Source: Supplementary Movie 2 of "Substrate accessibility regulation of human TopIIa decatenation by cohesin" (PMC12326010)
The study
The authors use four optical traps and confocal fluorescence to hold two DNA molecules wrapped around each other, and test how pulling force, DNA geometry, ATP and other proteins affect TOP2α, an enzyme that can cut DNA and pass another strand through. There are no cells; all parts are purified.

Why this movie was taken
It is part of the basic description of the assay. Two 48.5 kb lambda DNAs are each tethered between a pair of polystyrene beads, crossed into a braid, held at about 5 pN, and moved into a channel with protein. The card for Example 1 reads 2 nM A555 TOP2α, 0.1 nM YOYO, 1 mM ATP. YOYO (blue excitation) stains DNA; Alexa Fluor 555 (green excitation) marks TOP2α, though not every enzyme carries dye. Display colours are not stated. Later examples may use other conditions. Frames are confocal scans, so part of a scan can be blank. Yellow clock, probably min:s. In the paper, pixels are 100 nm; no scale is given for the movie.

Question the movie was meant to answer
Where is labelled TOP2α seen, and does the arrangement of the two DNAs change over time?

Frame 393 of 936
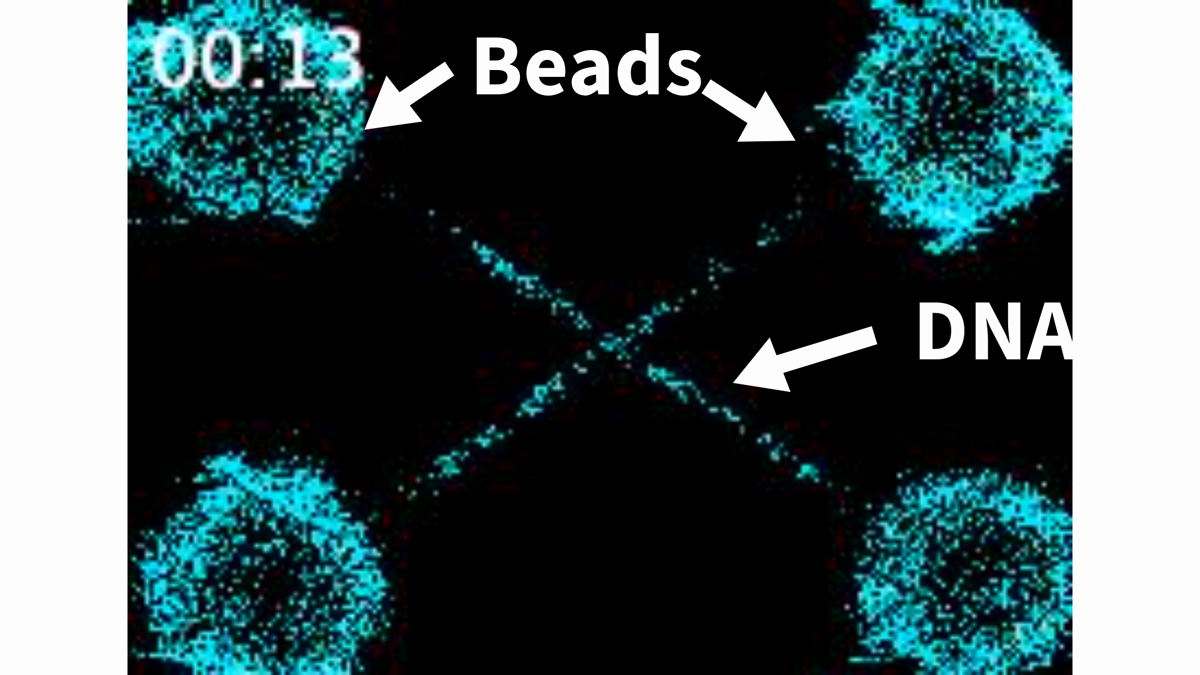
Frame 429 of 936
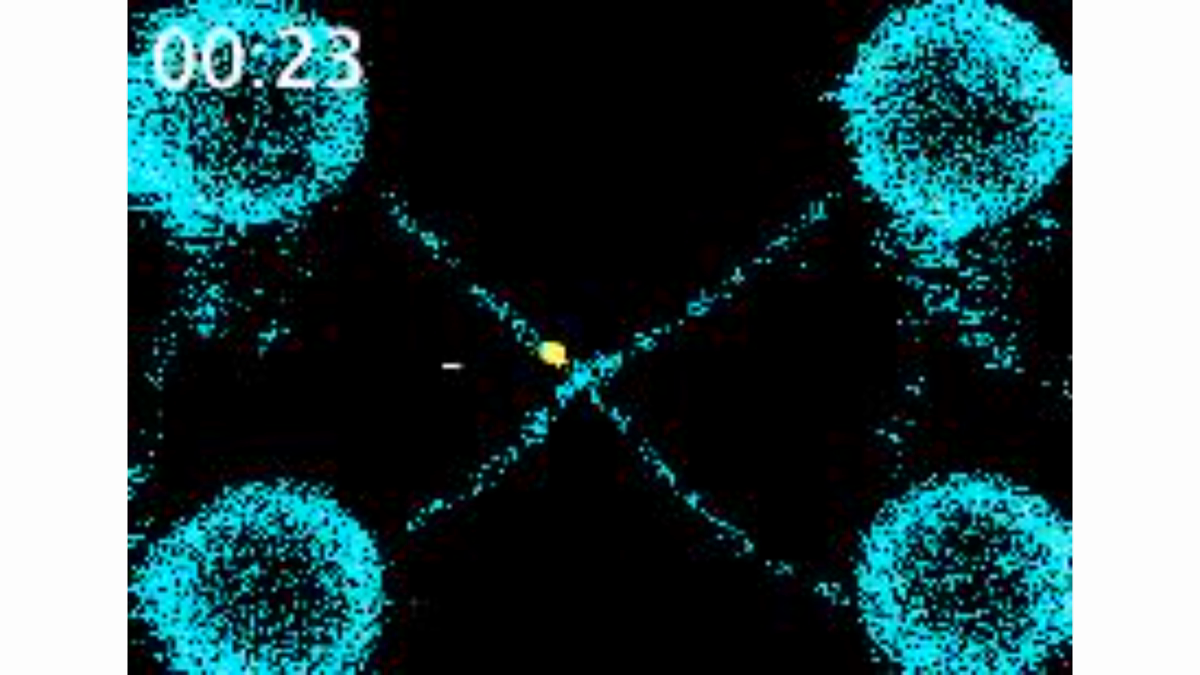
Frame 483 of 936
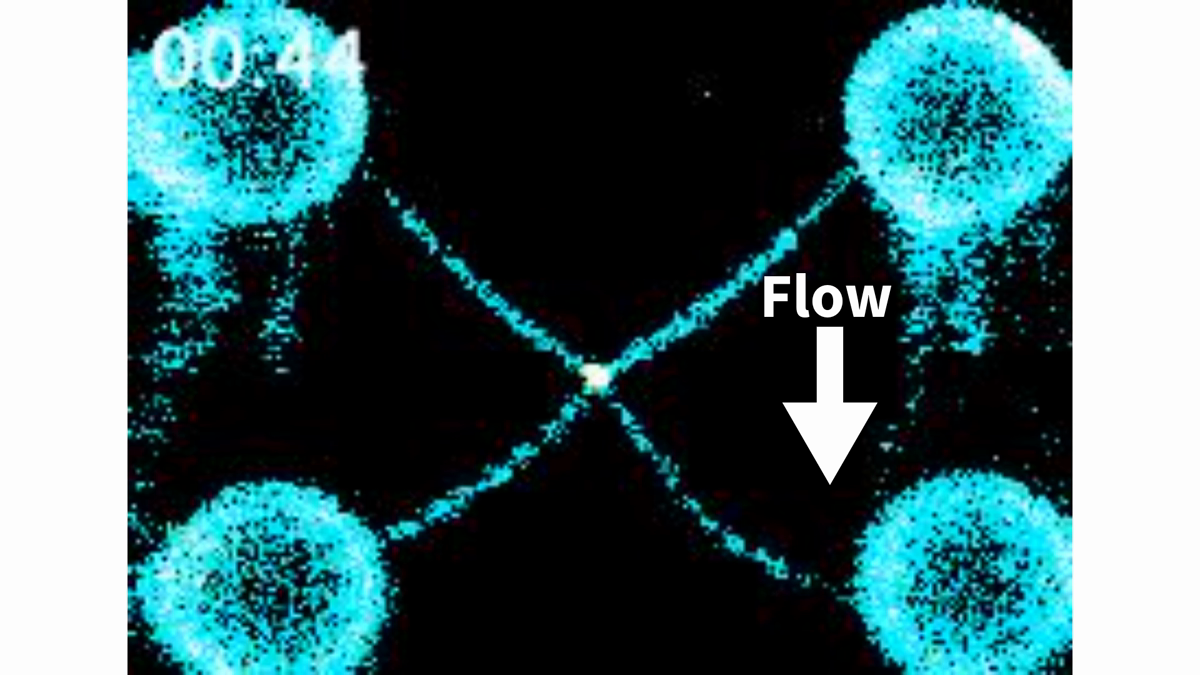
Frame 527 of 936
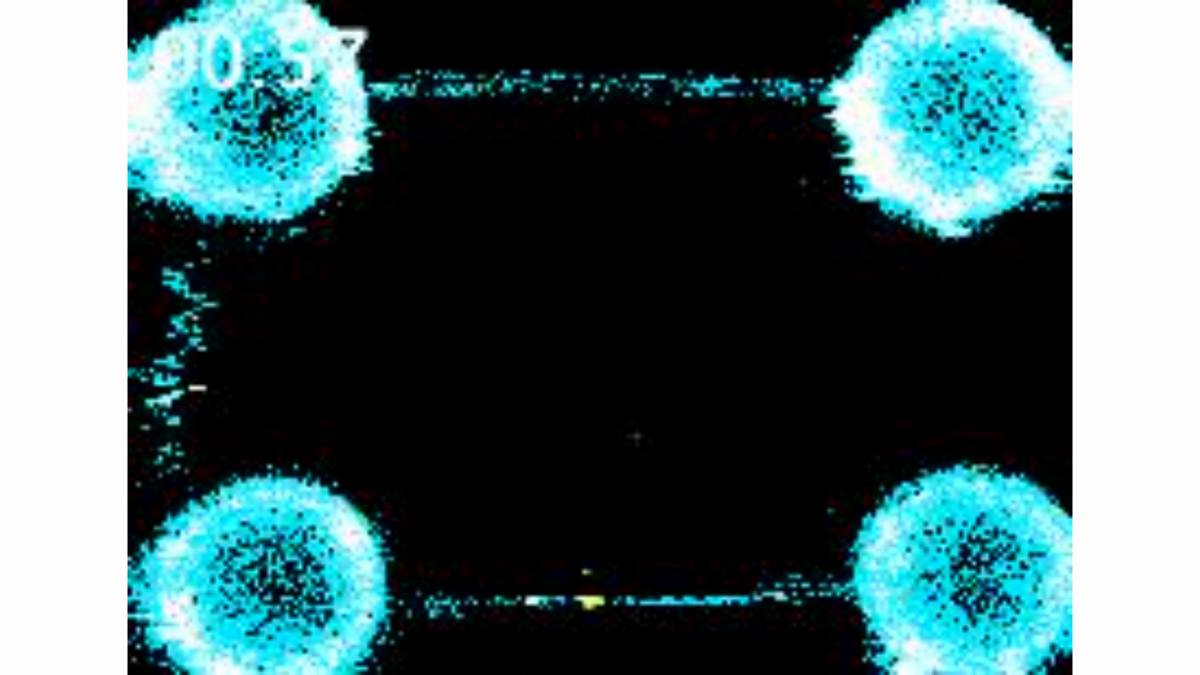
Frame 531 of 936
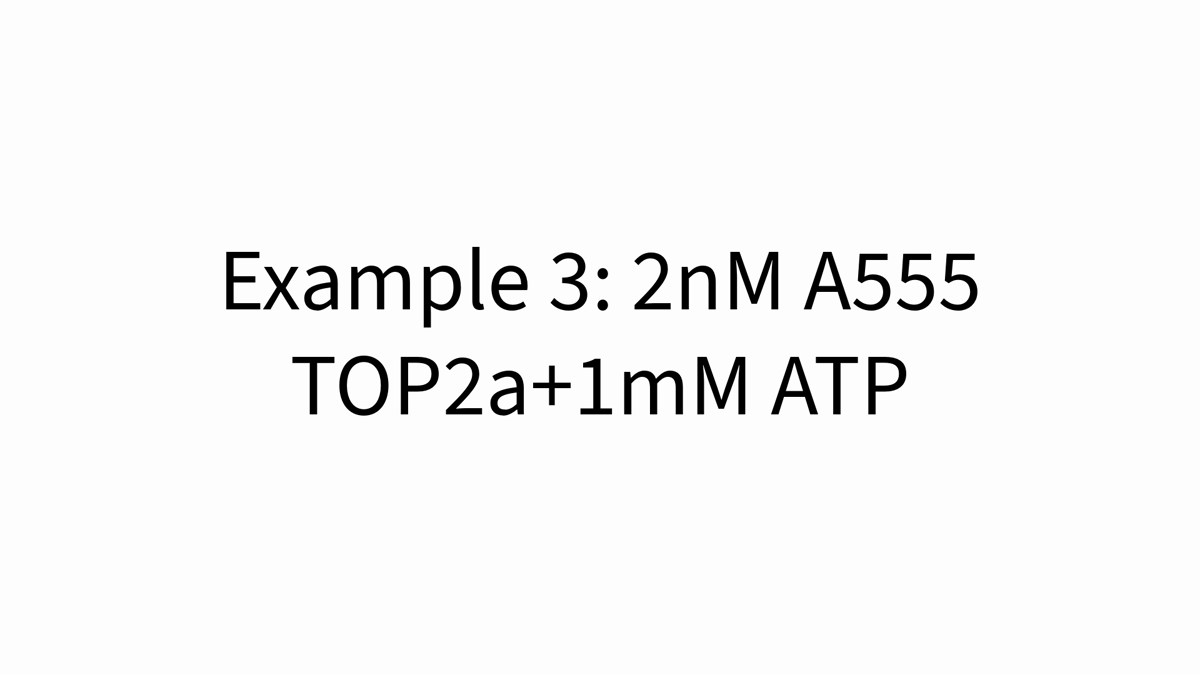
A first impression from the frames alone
A bright TOP2α focus occupies the crossing for about 20 s with ATP before release. Seen: one A555 focus is at the junction from 00:27 through 00:47 and moves with it under flow; the X persists throughout. The junction foci in the other examples are fainter and visible only briefly before separation. Known from my notes: in longer braids human TOP2α passes about one strand per second, and the assembly movie shows a single wrap. Inference: the brightest and most stable occupant may be a waiting or non-productive state, while the enzyme that acts may be short-lived or undyed. Several wraps, a slow crossing geometry or late productive firing of the same enzyme are alternatives. Four examples with different sensitivity cannot establish a relation.

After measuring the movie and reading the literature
Labelled TOP2α sat 20 s before DNA release
In one of four examples, a glowing topoisomerase spot first seen beside the crossing of two DNAs was at the crossing for at least 20 seconds before the DNAs came apart, and the movie cannot say whether it was a stuck bystander or a slow worker.

What cannot be tested comes first: dye number, enzyme exchange, undyed enzyme and force are unavailable for this event, so which enzyme cut the DNA is unknown. The case is one event, in one of four examples.

TOP2α must hold one DNA, capture a second and pass it through. In Example 2 a bright A555 focus does occupy the crossing before release. Eight distinct 3.4 s scans lie behind the stated frames. The focus is at the crossing in 7 of 7 scans from 00:27 to 00:47, follows it when flow moves it by about 30 px, and the upper DNA is free by 00:51. The dwell is at least 20 s and under about 28 s. The observation stands.

Two details were missed. At 00:23 the focus is not at the crossing: it sits on the upper-left arm while the other strand is separate in the same scan lines, and the strands meet about 36 px (0.7-0.8 µm) away. Movie 1 shows that upper arms belong to one DNA and lower arms to the other. After release a focus of similar signal lies on the lower DNA at 0.41-0.43 of its length, where the crossing was at about 0.45, and none on the upper DNA. A second spot and the 1-2 kb mismatch mean that this may be chance; that it is one molecule is inferred.

Is it a non-productive occupant? The movie cannot tell. One passage per second is the wrong yardstick: it comes from about 1 pN and long braids. At 5 pN the paper reports 35 s from entry to resolution, and the authors' reply 106-200 s per resolution, so a 20 s wait is ordinary. Against late firing, enzyme pre-loaded with ATP sat at the junction in 6/8 trials and resolved 0/8, this focus began off the crossing, and flow was renewed before release. Late firing and stalled bystander are nearly equally likely. Brightness is no guide because the display saturates, and no other example gives a second long dwell. Example 1, whose X persists with no detected junction focus before release, fits an undyed actor, but my detector missed a faint labelled signal there too.

The paper prints what appears to be this event as stills in Supplementary Fig. 2d without a dwell, and tells reviewers that binding to resolution is mostly too fast to measure. The waiting or lapsed enzyme was proposed by Yogo et al., the stalled closed state by the source paper. This is a real single case of a known kind, of modest value as a lead: presence at the junction alone does not identify the acting enzyme.

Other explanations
1. Stalled bystander, another undyed enzyme acting (about 40%). For: first seen on one arm; preload with ATP 0/8 and rebraided 0/10 despite junction signal (8 of 10 and 7 of 9 in an earlier count); only a minimum of 50% of dimers carry dye; flow returned 10-14 s before release and could bring fresh enzyme; in Example 1 the X persists at 00:54 with a bright focus on an arm and none detected at the junction, then releases by 01:00. Against: no second focus arrives; an undyed actor cannot be tested, and in Example 1 my detector also missed the faint junction signal that the authors label at 00:48.
2. Several dimers at the junction (about 10%). For: two spots on the lower DNA afterwards. Against: the fainter spot is YOYO-rich and may have bound later.
3. Flow changed geometry or tension (below 5% as sole cause). Flow coincides with release, but cannot unlink intact DNAs; both span at 00:57.
4. Several wraps: text and Movie 1 describe one braid; the wrap number of this event is not stated; unlikely.
5. Repeated frames, scan shear, saturation: do not explain presence or dwell; saturation prevents dye counting.

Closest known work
Nearest opened: PMC3322154, Yogo 2012 (passages): human TOP2α, X-shaped braid near 1 pN, bursts of 8±4 s; enzyme proposed to stay on one DNA about 10 s awaiting the other, then leave or lapse into an inactive state; single-cross waits grossly like those of 30-turn braids. Same: the waiting or lapsed enzyme. Differs: enzyme not seen, lower force.
PMC12326010 (opened; source): same event as stills; non-productive junction-bound TOP2α already proposed for pre-loaded and rebraided DNA. Left as new: the 20-28 s dwell of a visible focus before release and its off-crossing position one scan earlier, n = 1.
Seen in search only: PMC10154222, PMC10611788, PMC13622454. Four searches are not exhaustive.

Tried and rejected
Repeated frames: real, but 8 distinct scans remain. Scan shear as cause of the 00:23 offset: judged unlikely from row-by-row strand positions. Photon counting: not possible, display saturated. Loss of signal at 00:57 (61k): not interpretable, the taut line is only a few scan rows high. Comparing brightness with dwell across examples: rejected, gains differ, Examples 3 and 4 have no DNA stain, Example 1 scans at about 6 s. My cluster detector, which flags Example 1's bright arm focus at 00:54, did not flag its labelled junction signal at 00:48, so weak junction occupants can be missed. DNA breakage: rejected, both DNAs span at 00:57.

